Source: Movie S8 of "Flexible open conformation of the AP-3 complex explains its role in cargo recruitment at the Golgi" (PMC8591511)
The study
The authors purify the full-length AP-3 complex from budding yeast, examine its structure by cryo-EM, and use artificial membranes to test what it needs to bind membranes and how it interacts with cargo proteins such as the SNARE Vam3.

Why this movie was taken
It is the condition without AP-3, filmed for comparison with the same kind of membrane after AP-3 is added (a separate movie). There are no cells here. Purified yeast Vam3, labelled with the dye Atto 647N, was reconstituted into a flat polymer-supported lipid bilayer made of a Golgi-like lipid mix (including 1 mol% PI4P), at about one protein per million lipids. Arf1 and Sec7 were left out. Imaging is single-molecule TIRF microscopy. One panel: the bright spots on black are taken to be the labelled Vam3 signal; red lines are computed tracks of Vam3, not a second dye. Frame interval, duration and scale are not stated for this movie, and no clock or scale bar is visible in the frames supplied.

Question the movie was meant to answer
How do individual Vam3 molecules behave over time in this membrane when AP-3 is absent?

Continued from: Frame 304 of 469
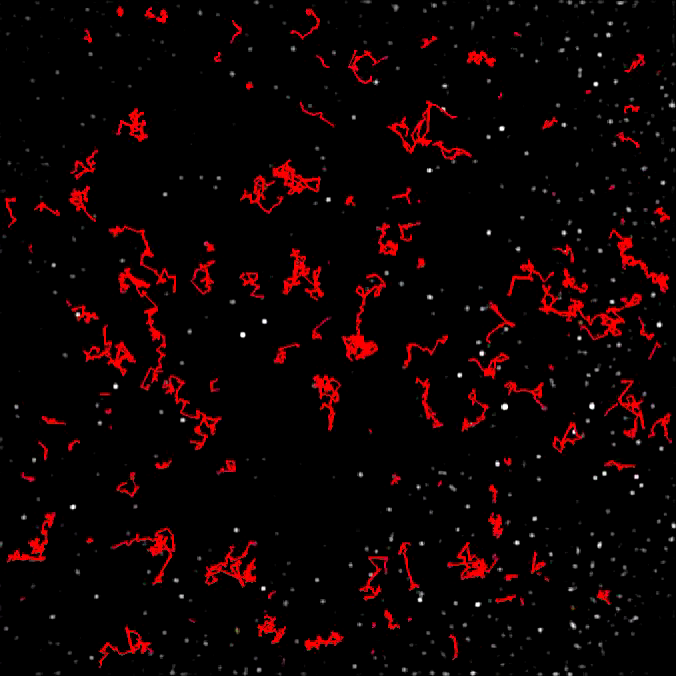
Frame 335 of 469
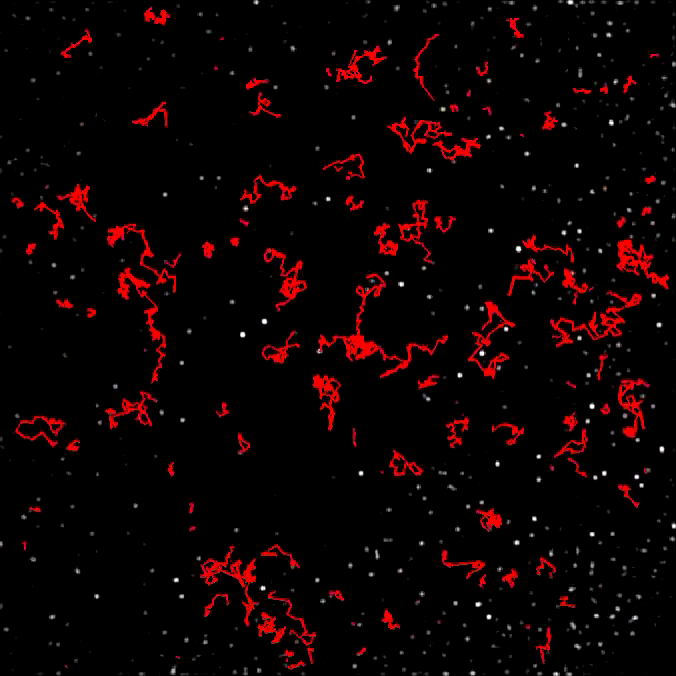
Vam3 keeps diffusing independently, and the molecule lingering below the long central arm breaks free. Within the first few frames its bright spot leaves the knot and draws a path leftward, and it is still moving at that path's tip at the end. Meanwhile a neighbour steps down and left, then doubles back and reaches the knot's right margin in the last few frames. One Vam3 had stayed on a small patch and moved off, so whatever held or slowed it was weak and reversible, and needed no AP-3.

Left of centre, the chain of wandering paths loses its lower half before mid-interval, while a new molecule later explores toward the gap. The dense right side of the upper-centre tangle and the bridge between the two right-centre pieces also go late, leaving no bright focus of gathered Vam3.

The main change in the trapped pool is sudden. The brightest spot below the right-centre tangle, fixed since the start, loses nearly nine-tenths of its signal within two frames. If it held several dyes, losing them together fits a vesicle or aggregate detaching better than independent bleaching, though shared dye quenching or one very bright dye cannot be excluded. Two other bright fixed spots beside that tangle stay put, while two at lower left dim or vanish late, fitting bleaching.

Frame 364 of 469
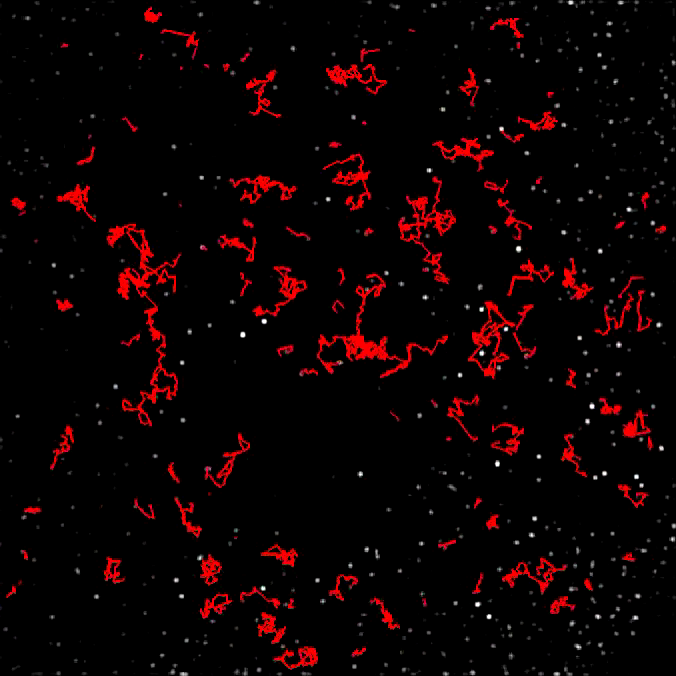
Vam3 keeps diffusing independently, and the two molecules that share the ground below the long central arm now part. The one that left the knot loops downward, still visible as a bright spot at the tip of its path, and then turns back up and right. The neighbour that arrived on the other side wanders over the knot's right margin, spreading it rightward by mid-interval. The growing knot is thus two overlapping walks, one already gone from it, and neither shows firm capture, as expected without AP-3.

Around the two bright trapped spots at right-centre, paths first fill in between them, then send arms up and down to the right past the upper spot, while both spots stay put. Passing Vam3 again shows no sign of sticking to them.

Above, a branching tangle reaches down and then up but loses its left knot. The dense trace below the central knot vanishes early, as do most of the bottom-left tangle and, slightly later, the large right-edge tangle. Each goes mostly in one step, as when a single long track ends by bleaching or failed linking, and none leaves a new bright focus. Most bright stationary spots persist, and both pools still coexist.

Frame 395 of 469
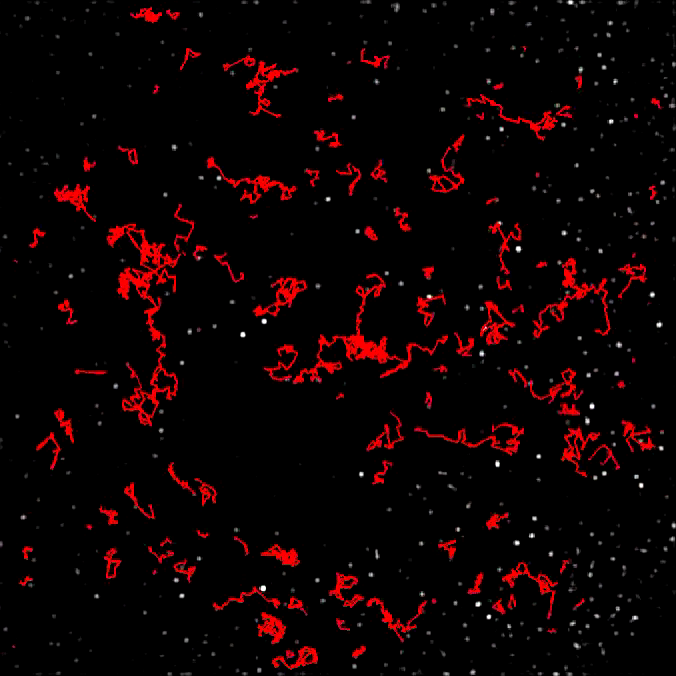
Vam3 keeps diffusing independently, and its trapped pool turns over where passing molecules had been exploring. Of the bright trapped spots at right-centre, the one right of the tangle drops abruptly past mid-interval to a faint residue in place, which fits bleaching or blinking of most of its dyes. The lower one keeps nearly all its signal. Just before the drop, another bright point appears within one frame under the tangle's traces and stays fixed, through dye recovery, capture or arrival. The tangle itself then loses its left and lower parts together, as one track ending would.

The core below the long central arm barely changes, because the molecule that filled it has moved off and is still lengthening its path at lower left until it meets a neighbouring trace. The unchanged core is old history, not continued confinement.

The branching tangle above loses its left part first and is gone by the end, again exposing no assembly. Meanwhile, one path in the lower right-centre extends far left, another at upper right heads up and left, and one between them runs downward. These mixed headings again favour diffusion over flow.

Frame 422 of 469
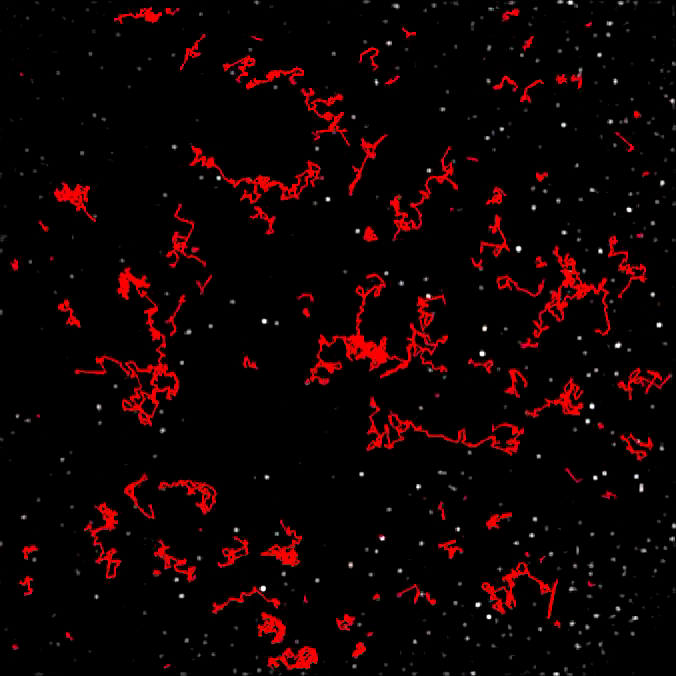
Vam3 keeps diffusing independently, and one vanishing tangle now uncovers a trapped molecule. The right-centre tangle disappears late and leaves a bright stationary spot, unlike most earlier losses. The spot was already partly visible beneath the tracks at the start of the interval, so it is more likely a Vam3 trapped earlier than a gathering formed now. The spot below it stays bright and fixed.

The largest loss is left of centre, where the upper part of the chain of paths vanishes in one step just past mid-interval. It had been drawn in order, out to the left and back, so it was probably a single long walk. Above centre, a path steps down and left from a looped trace and meets its neighbour; the loops then vanish while the path remains, as overlaid histories should. Elsewhere, traces lengthen downward and right at upper centre, and rightward from lower left, again favouring diffusion over flow. The core below the long central arm stays unchanged, so its trace says little about current confinement.

The compact tangle left of it goes early without exposing a new focus, and a bright spot nearby disappears later, through bleaching or possibly release. Both pools still coexist without AP-3.

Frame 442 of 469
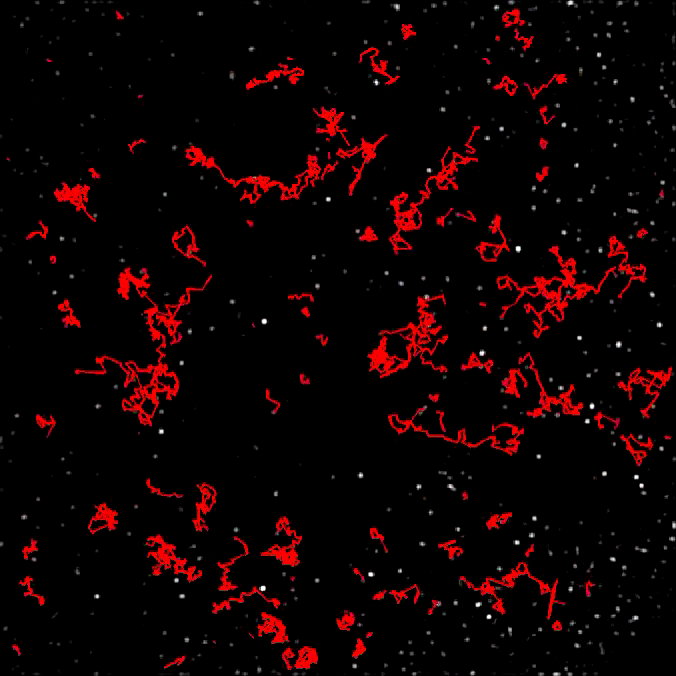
Vam3 keeps diffusing independently, and the site once suspected of confining it now separates into two walks. Within the first few frames the long central arm, the left part of its core and the path trailing away at lower left vanish together, while a compact knot survives on the right. The lost trace had been drawn in order, down the arm, over the core and then out to the left, so it was probably one Vam3 followed for more than 250 frames. About 110 of those frames were spent on the core before it left. That supports a temporary stay, by weak trapping or by chance, followed by escape. The surviving knot belongs to the neighbour that arrived later. No bright focus remains where the arm and left core stood. Late on, a path extends left from the adjoining tangle over the knot, showing again how neighbouring walks overlap.

To the upper right, a branched path lengthens both upward and downward, while another in the lower right-centre sends an arm up and left, again favouring diffusion over flow.

Most bright stationary Vam3 spots persist. The one exposed at right-centre is only slightly dimmer and has not moved, within the flicker expected of a trapped dye. Without AP-3, both pools still coexist.

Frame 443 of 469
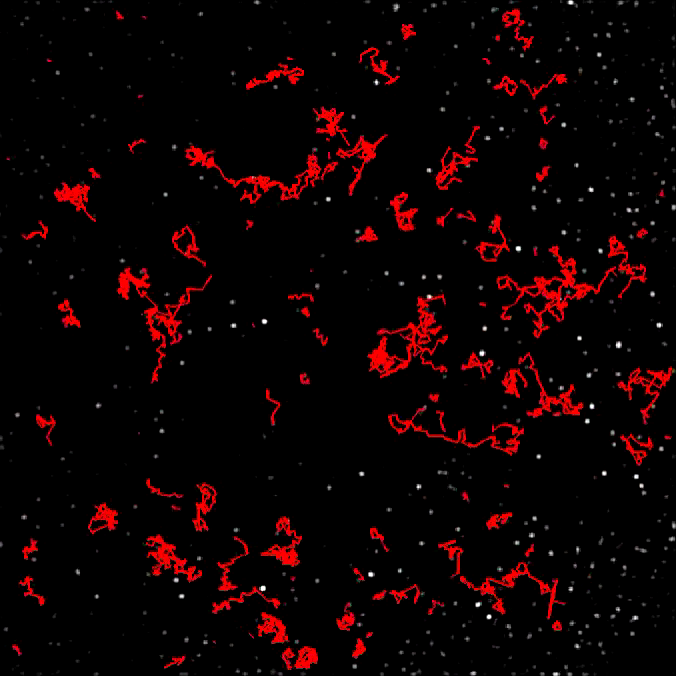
Vam3 keeps diffusing independently, and this single step shows how abruptly its recorded histories end. The broad looped tangle left of centre vanishes at once, leaving only the tail of the neighbouring walk that had run into it. Only dim spots remain there, so it held no bright assembly. Right of upper centre, the joined, branching path loses its linking stretch and lower loops together, leaving two separate pieces, probably different molecules whose walks had overlapped. Tracks lost whole within one step fit bleaching or failed linking better than any change in Vam3's motion.

Other molecules still move: one below centre steps downward, while in the lower right-centre a short trace extends down until it meets the long branched path, another likely overlap.

A bright spot appears beside the brightest stationary one left of centre. It could be a recovering dye or a Vam3 passing through; one frame cannot show whether it is trapped. Most other bright spots hold position without AP-3.

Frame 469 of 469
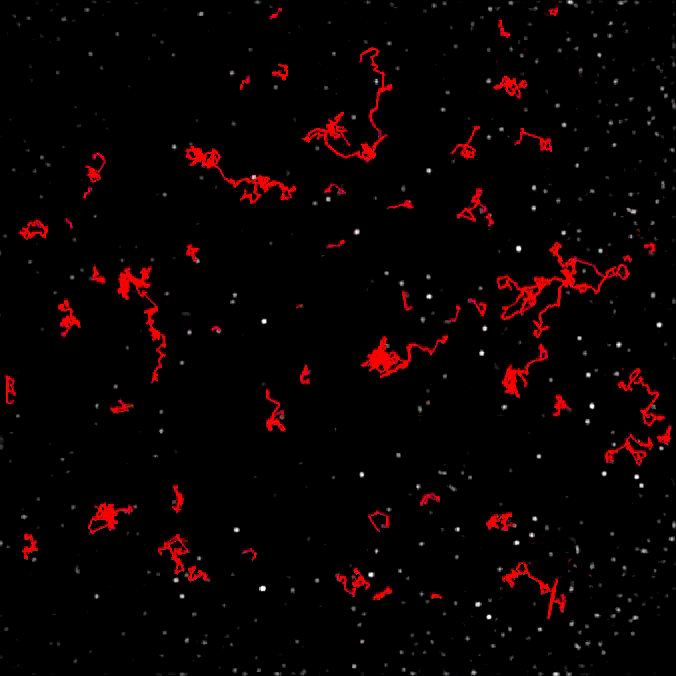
Vam3 ends the movie as it began, diffusing as separate molecules alongside a trapped pool. The tangle near the centre loses its whole upper branch almost at once, while its dense core and right arm persist, so it held overlapping histories. The bright spot at the top of that branch was already visible and stays put, so it is probably an old trapped Vam3 rather than a new assembly. The long path in the lower right-centre disappears abruptly past mid-interval, as one track ending would, with no bright focus along its length.

At upper centre, a path reaches down late to meet its neighbour as the adjoining bridge vanishes, while at lower left an arm extends rightward, again favouring diffusion over flow. Over the last dozen frames the traced area shrinks by about 40%, yet the number of moving spots hardly changes. Tracks are closing; Vam3 is not stopping.

A stationary spot above centre alternately dims and brightens without moving, supporting blinking. The spot that appeared left of centre last time was there for a single frame, so it was passing or blinking rather than caught; a different one lights up nearby at once and holds position. Without AP-3, no lasting gathering of mobile Vam3 appeared; immobility alone therefore cannot be credited to AP-3 in the comparison movie.

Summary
Vam3 is a yeast vacuolar SNARE anchored by one transmembrane helix; in cells, AP-3 carries it from the Golgi to the vacuole (PMC7560216). Here Vam3 sits in a Golgi-like bilayer without AP-3, so nothing added should grip or gather it.

Vam3 starts as hundreds of mostly separate spots (frame 2). By frame 5 some molecules move along short, bent paths with mixed headings, while many others, including most of the brightest, stay put. By frame 45 the paths have become branching, self-crossing tangles, as expected of thermal diffusion. Tangles form and vanish until frame 469. Some break up piecemeal, as overlapping walks should; others vanish whole in one step and had been drawn in order, as one molecule's long walk should. Most leave no bright focus. Traces end soon after they stop growing, probably by bleaching, blinking or failed linking.

The stationary pool persists but turns over throughout: between the noted frames, spots are lost and others light up at fixed positions. About 60% of the clear stationary spots of the opening frames are still lit near frame 460. No lasting gathering of mobile Vam3 is visible.

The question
The movie answers this partly. Without AP-3, individual Vam3 molecules form at least two pools: one wanders laterally, with mixed headings that favour diffusion over flow, and one stays fixed. About 80% of clearly visible spots keep their position over four frames, about 90% of the bright ones, against 3% expected by chance. This may overstate the fixed share, because moving spots are dimmer and often lie under their tracks. Mobile Vam3 can also linger: one molecule covered a small patch for about 110 frames and then left (about frames 190–305).

The movie gives no diffusion coefficient, since scale and interval are missing. If its frames match the paper's 15-second AP-3 recording of 455 frames, the interval is about 33 milliseconds and that stay lasted between three and four seconds. In the companion movie with AP-3 (Movie S9), traces cover about a tenth of this area at matched frames and about 91% of spots stay put. This agrees with AP-3 slowing Vam3, but it compares one field with another, and fading is faster there. Because a large fixed pool exists here, immobility alone is not evidence of AP-3 binding.

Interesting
First, a sizeable stationary pool exists without AP-3. I am confident of the immobility but not the cause. Bilayer defects, the support or unfused vesicles could hold Vam3, and so could the label: Atto 647N is hydrophobic, and its conjugates are known to stick to surfaces (PMC3774629). Several spots dim in steps or blink in place, and one very bright spot lost nearly nine-tenths of its signal within two frames (about frame 305), as a detaching particle might. A less hydrophobic dye, bleaching-step counting and a lipid dye would test these.

Second, mobile Vam3 passes near trapped spots without visible capture (loops around frame 206, paths around frames 335–364). If those spots hold several Vam3 copies, self-association may be weak in this membrane. My confidence is low, because tracks may overlap and copy number is unknown. Two-colour Vam3 at higher density could test it.

Third, the right-hand third of the field holds about half of the spots in frame 2 and still in frame 469. The support may vary in its trapping of Vam3, although illumination or focus could contribute. Movie S9 is instead sparsest on its right, so the pattern is not fixed across recordings. Moving the stage, or mapping a uniform lipid dye, would separate these.

